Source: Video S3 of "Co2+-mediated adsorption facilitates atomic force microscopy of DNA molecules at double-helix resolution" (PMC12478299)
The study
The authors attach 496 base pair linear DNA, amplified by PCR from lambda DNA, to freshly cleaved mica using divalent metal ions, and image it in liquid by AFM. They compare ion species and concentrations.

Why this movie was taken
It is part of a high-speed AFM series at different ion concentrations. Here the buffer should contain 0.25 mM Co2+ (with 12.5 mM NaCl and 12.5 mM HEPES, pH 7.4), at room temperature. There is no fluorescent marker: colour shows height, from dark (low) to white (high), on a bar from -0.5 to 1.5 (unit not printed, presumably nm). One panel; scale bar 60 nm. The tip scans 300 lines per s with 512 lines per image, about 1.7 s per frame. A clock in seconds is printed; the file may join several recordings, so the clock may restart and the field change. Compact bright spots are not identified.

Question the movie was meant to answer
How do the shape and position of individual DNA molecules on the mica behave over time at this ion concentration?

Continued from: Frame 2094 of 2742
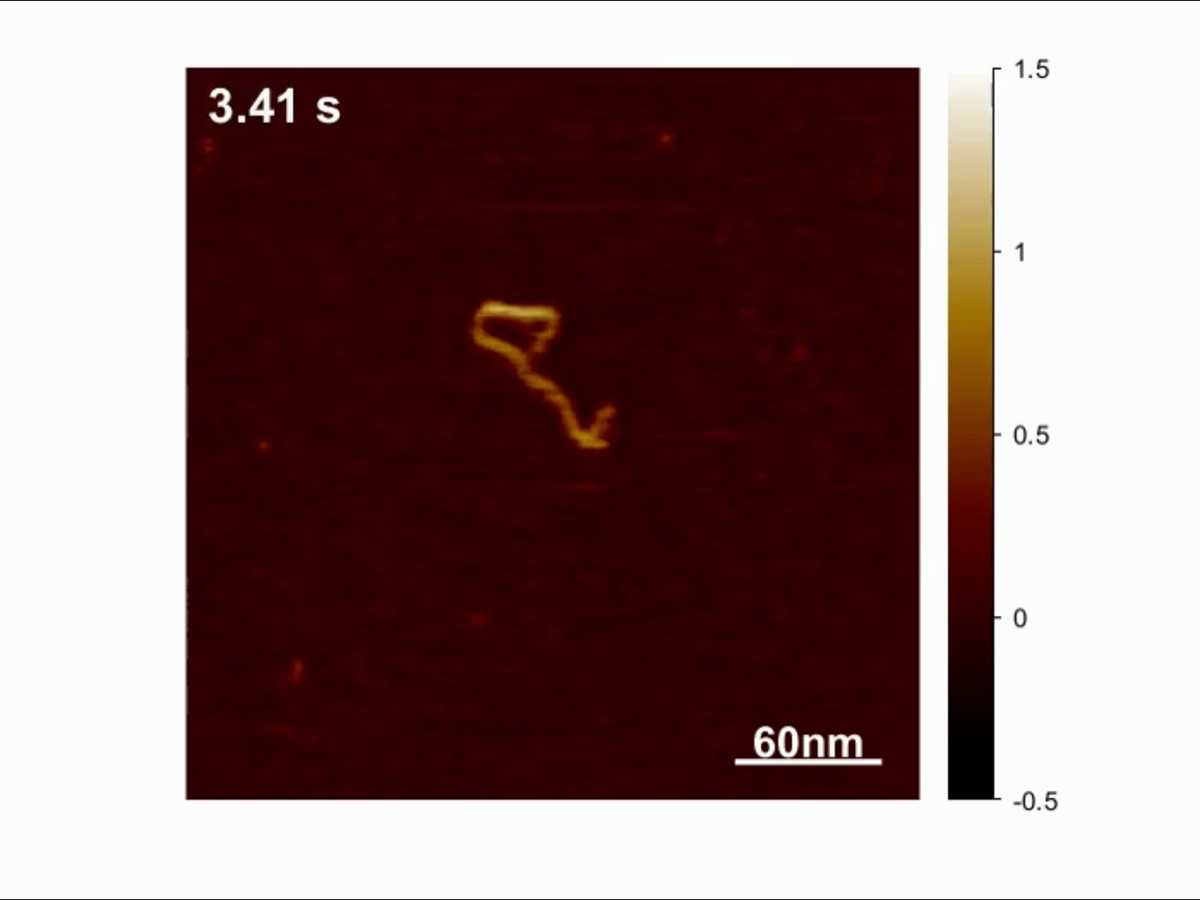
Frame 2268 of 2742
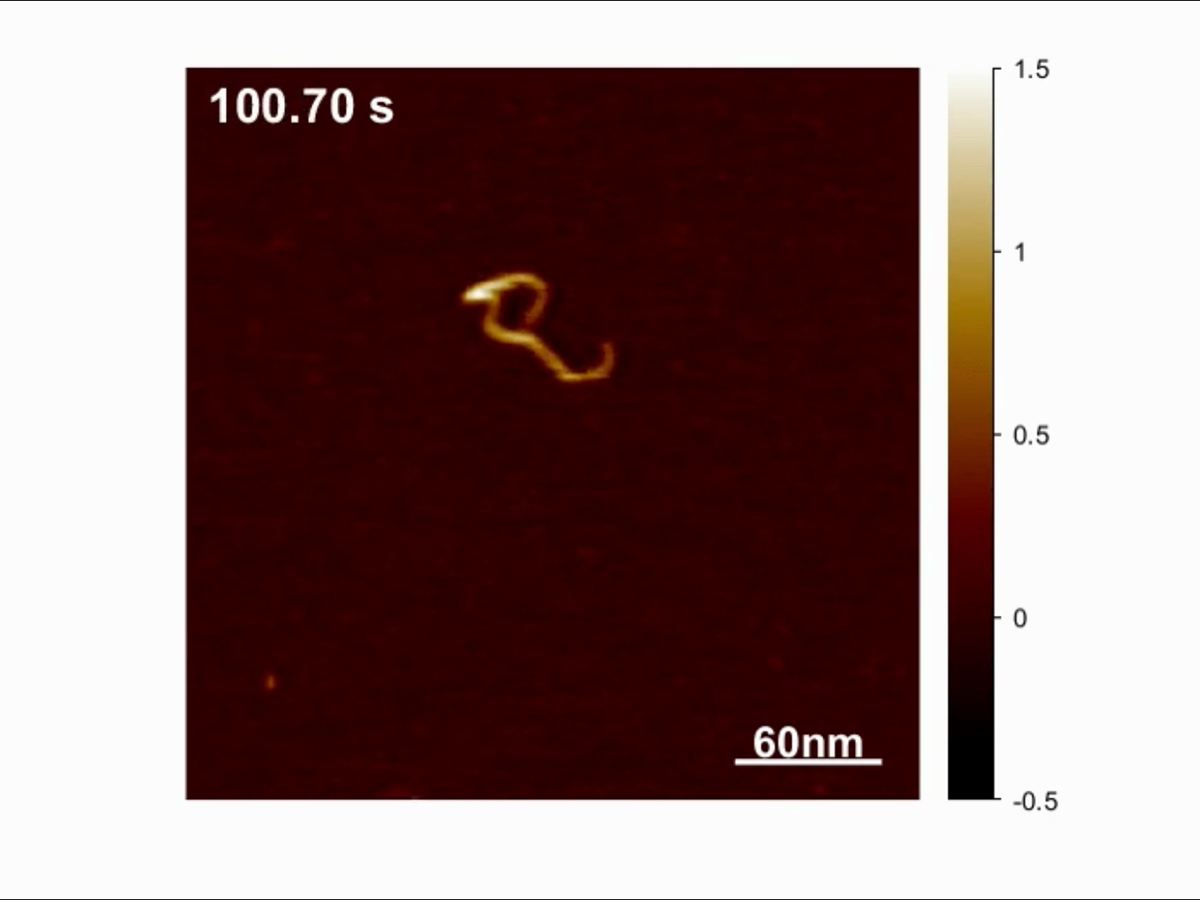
The DNA sharpens one corner of its loop into a tight fold while staying bound to the mica. That corner is already taller at 17 s, and by 51 s it protrudes from the loop as a stub 10–20 nm long, still there at 100.7 s. Counting the stub twice gives about 135–140 nm, matching the start, so existing duplex has probably been drawn into a hairpin. The stub rises well above the rest, which arms lying side by side would not readily explain: they may partly overlap, a kinked duplex may lift off, or a particle may have bound. Ion bridges between the arms could steady the fold, but aren't shown.

The loop's free end is off its own strand by 6.8 s, meets it again from about 32 to 43 s, then lets go and hovers nearby, so contacts closing the loop are brief. The forked end is one mobile end: at 6.8 s it curls into a ring about 10 nm across, at 8.5 s it is an open hook, at 15.4 s it looks split again, and from 17 s it traces singly, later swinging between straight and hooked. So tight a ring in a stiff duplex is costly, which probably explains why it opened within two seconds.

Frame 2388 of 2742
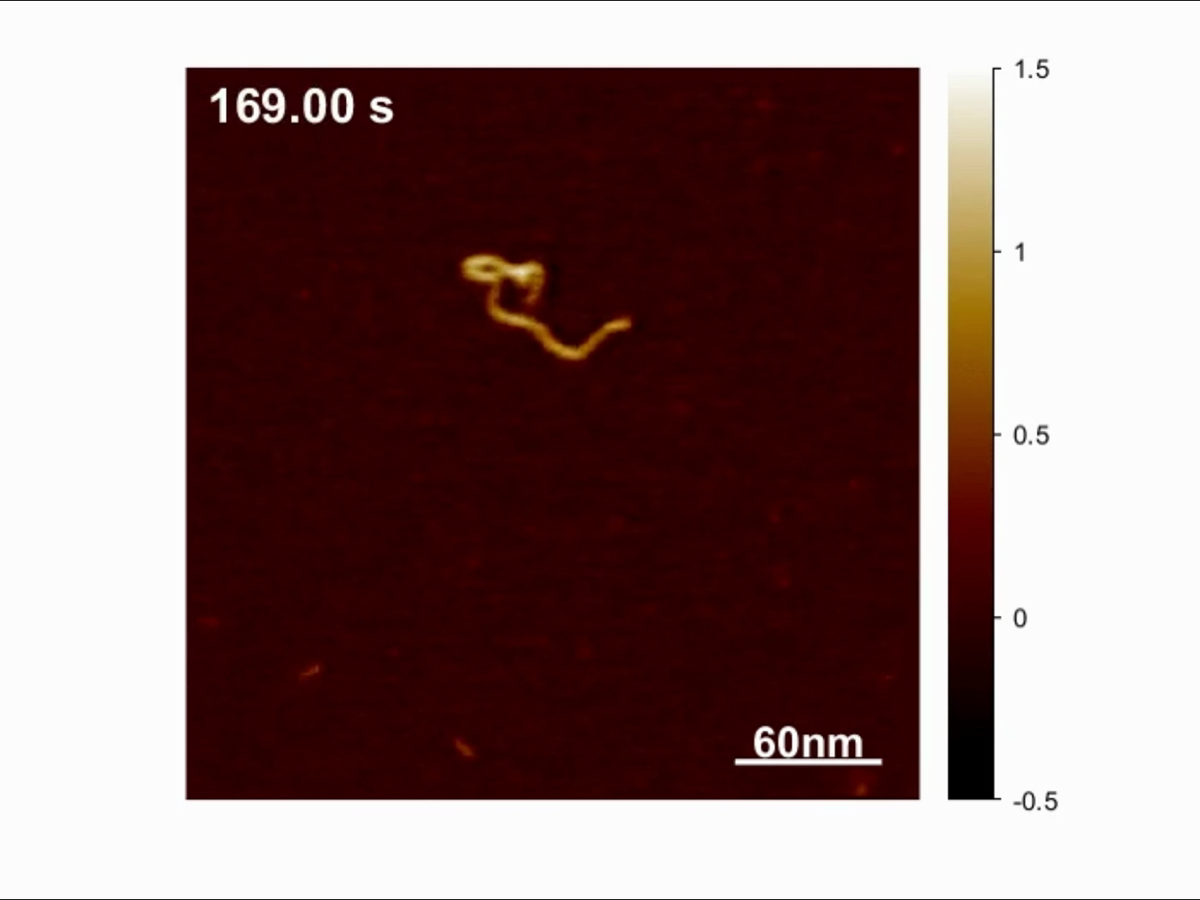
The DNA opens its tight stub into a miniature loop, so that stub was probably folded duplex rather than a bound particle. Its two strands begin to separate by 110.9 s, a small gap flickers inside from about 118 s, and a clear ring at 145.1 s has become an oval about 20 by 10 nm at 169 s. The ring takes up roughly 40 nm of duplex, and the total path stays about 135–140 nm, so bending strain is redistributed without condensation. So tight a curve probably needs surface bridges or local kinks. Ion contacts at the neck may help, but whether the strands cross there is unresolved.

Beyond the ring, the upper free end curls into a tall fold by about 140 s, reaches down to its own strand at 157 s, and is clear of it again by 169 s, another brief self-contact. The opposite end's hook opens to a V by 134.8 s, then straightens outward, while the stretch between keeps its course: release remains local.

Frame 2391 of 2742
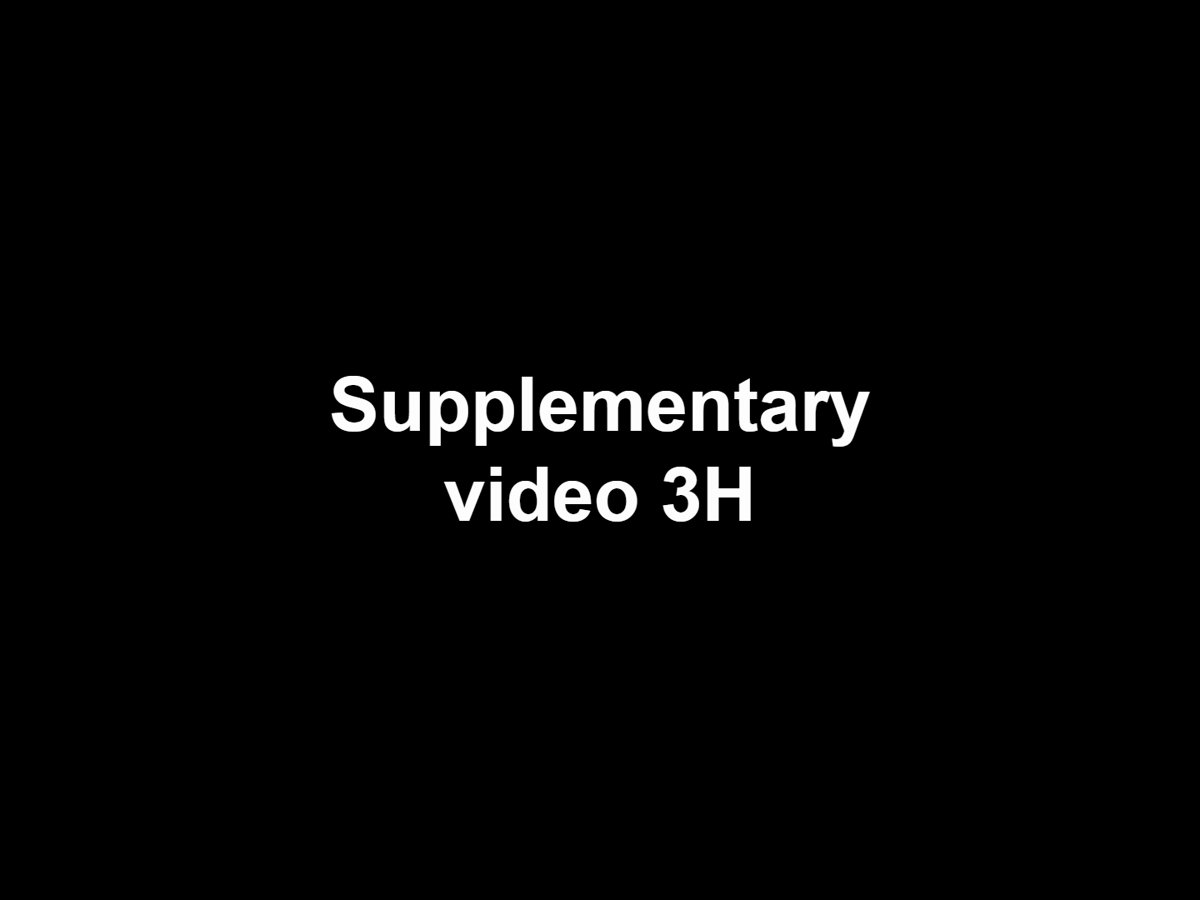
No DNA is imaged here: the "3H" title card ends the previous recording. Its duplex was last seen at 169 s, still on the mica with its small ring open and its upper end curled beside it, so whether that ring would have relaxed is unknown.

Across three recordings, all five traced duplexes stayed bound for nearly three minutes while parts of them rearranged, as expected if many exchanging ion bridges share the load. However, the authors may have chosen molecules that stayed, so this doesn't measure how often DNA detaches. Three of the five folded into tight hairpins or stubs, and two of these folds visibly reopened; ion contacts between strands, surface bridges and tip pushing all remain possible causes.

The duplexes in the last two recordings traced to only about 130–150 nm, against 175–185 nm for the first intact one. Hidden loose ends, scan distortion or different DNA could explain this. The card states no ion concentration.

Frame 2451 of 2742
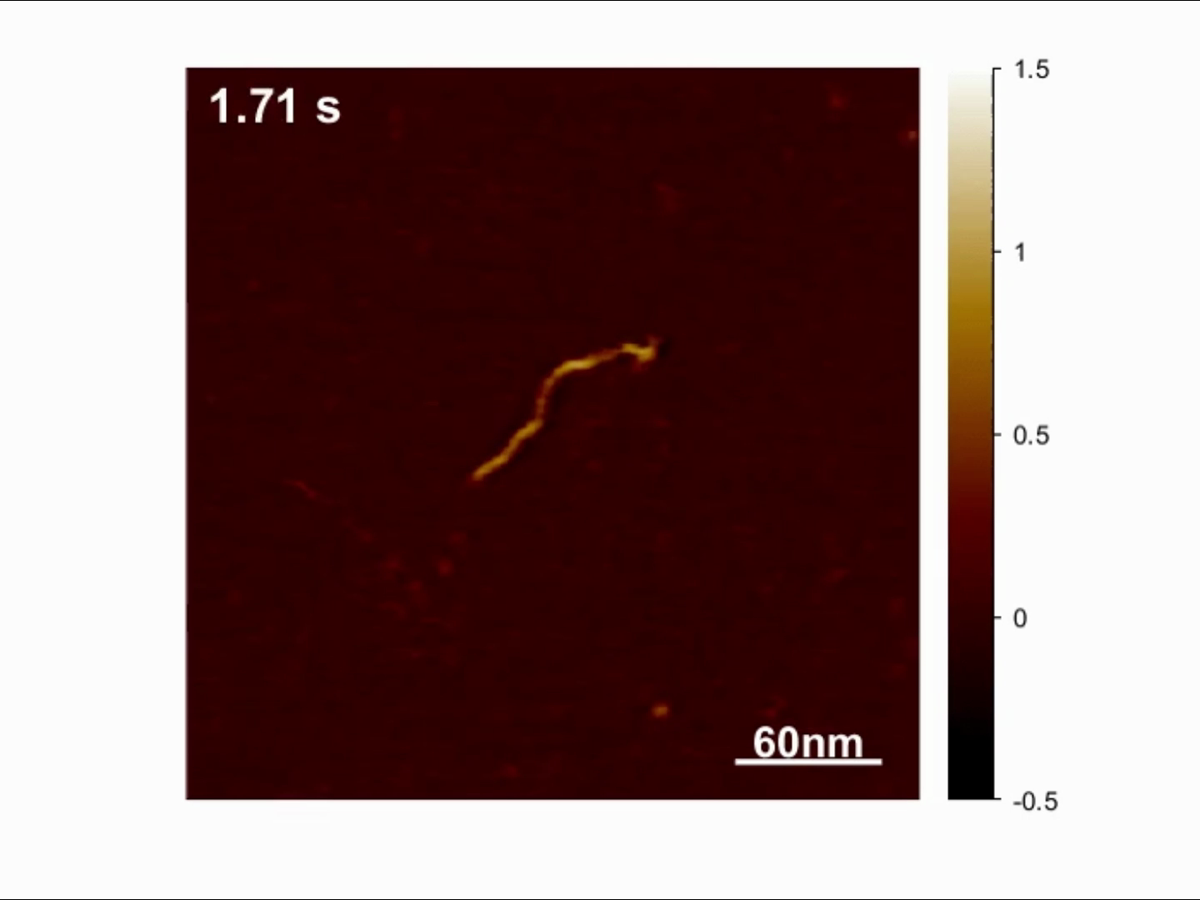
A single DNA molecule is bound in a more extended shape than those before it, with two gentle bends and no loop or hairpin, so this duplex carries little bending strain. The clock is back at 1.71 s with a new layout, so this is probably another field, again with no ion concentration stated.

The tip traces only about 100 nm of duplex, well short of the expected 169 nm. Faint, scattered marks continue past its lower end in a rough V. They may be the rest of the molecule, held by too few ion bridges to stay still under the tip. However, the whole V would add about 120 nm, too much for one 496 bp duplex, so a second barely held DNA, a sweeping end or surface deposits could also contribute. A shorter fragment remains possible.

The opposite end is small and forked, as expected for a loose end shifting between scan lines. Later scans should show whether the faint stretch settles into a traceable strand.

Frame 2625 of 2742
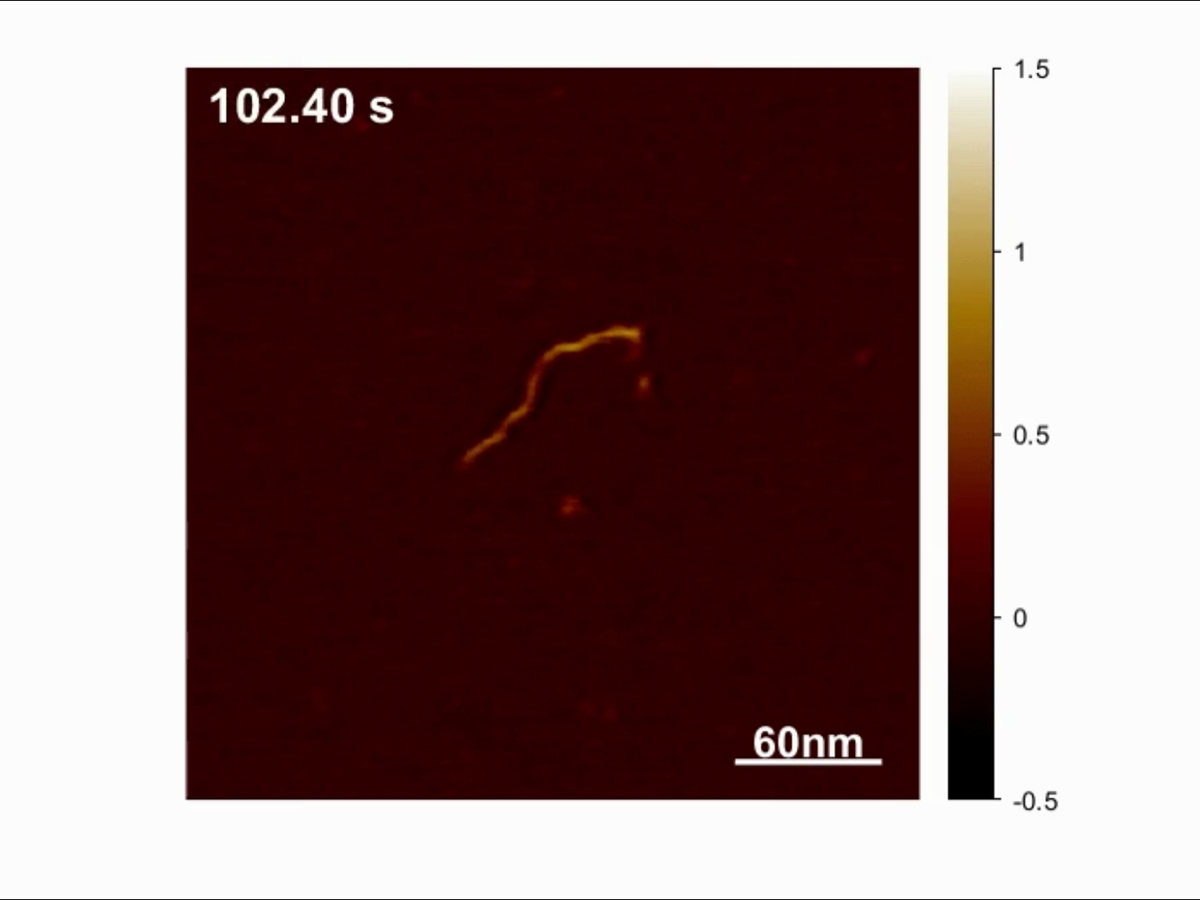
This DNA holds its course far more steadily than the earlier ones: its two gentle bends and traced length of about 100 nm persist to 102.4 s, and the whole molecule shifts less than 10 nm, which may be drift. Ion bridges along the traced stretch probably last longer or are re-formed in place. The relaxed shape also leaves little bending strain to drive rearrangement, though brief excursions could be missed.

Only the ends clearly move. The lower end hooks or splits repeatedly, near 18.8, 56.3 and 82–87 s, and is straight in between, as expected for a few terminal contacts releasing and rebinding.

The faint V is gone by 18.8 s and never settles into a strand, weakening my suggestion that it was the rest of this molecule. From 43 to 65 s a small spot wanders over the bare mica, coming from about 120 to 60–75 nm from the upper end. It is lost just as a spot appears about 20 nm below that end at 68 s, and that spot then stays 16–29 nm away to 102.4 s. It is probably the same mobile particle, caught near the DNA, though an otherwise loose continuation touching down there, or a shorter fragment, also remains possible.

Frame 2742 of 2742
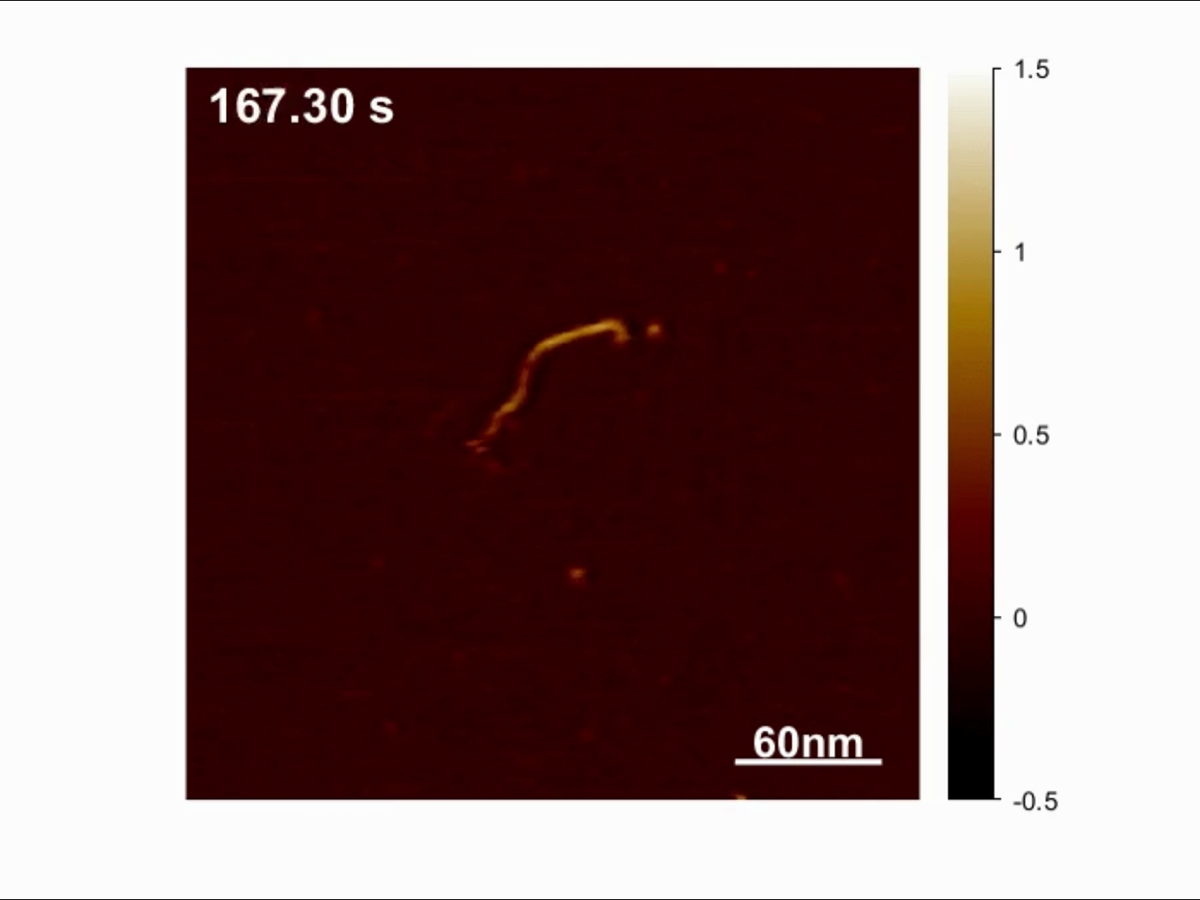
The DNA keeps its middle pinned to the end of the movie while its tips loosen, so ion bridges along the bends outlast those at the ends. The two bends barely change from 102 to 167 s. The upper tip curls down into a hook by 124.6 s and keeps it. The lower tip hooks at 104 s and curls again near 130 s, is straight at 145.1 s, forked at 155.3 s and ragged at 162–167 s, probably flickering as its last contacts release and rebind.

The spot beside the upper tip moves from below it to beside it, staying about 11–24 nm away for over a minute. Something probably keeps it there, perhaps contact with the loose tip or a continuation touching down at shifting points. However, another spot also wanders, and this one seems to have arrived across the mica, so a particle caught near the tip is at least as likely.

A faint broken strand about 80 nm long appears alongside only at 145.1 s, probably another barely held DNA; the early V may have been one too.

All six traced duplexes thus stayed bound through their recordings while parts moved, without clear condensation.

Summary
Double-stranded DNA and mica are both negatively charged, so divalent ions, presumably Co2+ here, must bridge them. The part of the file I followed contains four recordings of nearly three minutes each (3E to 3H), with six traced duplexes. All stayed bound while parts of them rearranged, probably because many weak, exchanging bridges share the load.

In the first recording, one duplex closed a loop by about 10 s and opened it by 30.7 s. It then folded back on itself from 42.7 to about 80 s, relaxed to an open U by 111 s and formed a sharp corner by 124.6 s, which opened and closed once more near 162 s. Its neighbour's arms swung and blurred throughout. In 3F, the left duplex's corner held its place until about 67 s before its arm swung away, while the right duplex crumpled between 70 and 100 s, reopened by 126 s and was hairpinned at 174 s. In 3G, one end curled into a ring about 10 nm across for under two seconds or so, and a tight stub elsewhere opened into a small ring by 145 s. In 3H, the middle held its course to 167 s while the ends flickered.

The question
The movie answers this partly. The DNA stays attached but isn't frozen: ends, arms and tight bends change within seconds, while other stretches hold for tens of seconds or longer. Frames 1371–1665 show this best, frames 1728–2031 show large reversible folding, and frames 2451–2742 show a nearly fixed middle. Traced lengths show bending and doubling back, without clear condensation.

It can't show that 0.25 mM Co2+ causes this behaviour: the condition is inferred, the later title cards state none, and no other concentration is compared. Tip pushing, drift, few molecules and possible selection of molecules that stayed also limit the answer.

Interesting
1. The first duplex folded repeatedly near one place (by 10, 42.7, 124.6 and 167.3 s). This could mark a flexible sequence, a nick or lasting surface contacts. I'm moderately sure the site recurs, but unsure of the cause. Mark one end, map the bend in many molecules, then change the sequence or repair nicks.

2. Later duplexes traced to only about 100–150 nm, against 170–185 nm for the first. Loose ends, fragments, scan distortion or a partial shift toward shorter A-form could explain this. The shortfall is clear, its cause isn't. Check the DNA on a gel, calibrate the scanner, and compare lengths under stronger attachment and other ions.

3. Long stretches moved together, as in 3F after 70 s, when one compact spot moved the same way, by about 20 nm, while others followed only the drift. Bridges may release cooperatively, or the tip may push; in other work, high-speed AFM imaging disrupted even single streptavidin–biotin bonds (PMC7496922). I'm fairly sure of the movement, but not of its driver. Vary tip force, scan direction and line rate at fixed Co2+, then vary Co2+ and Na+.

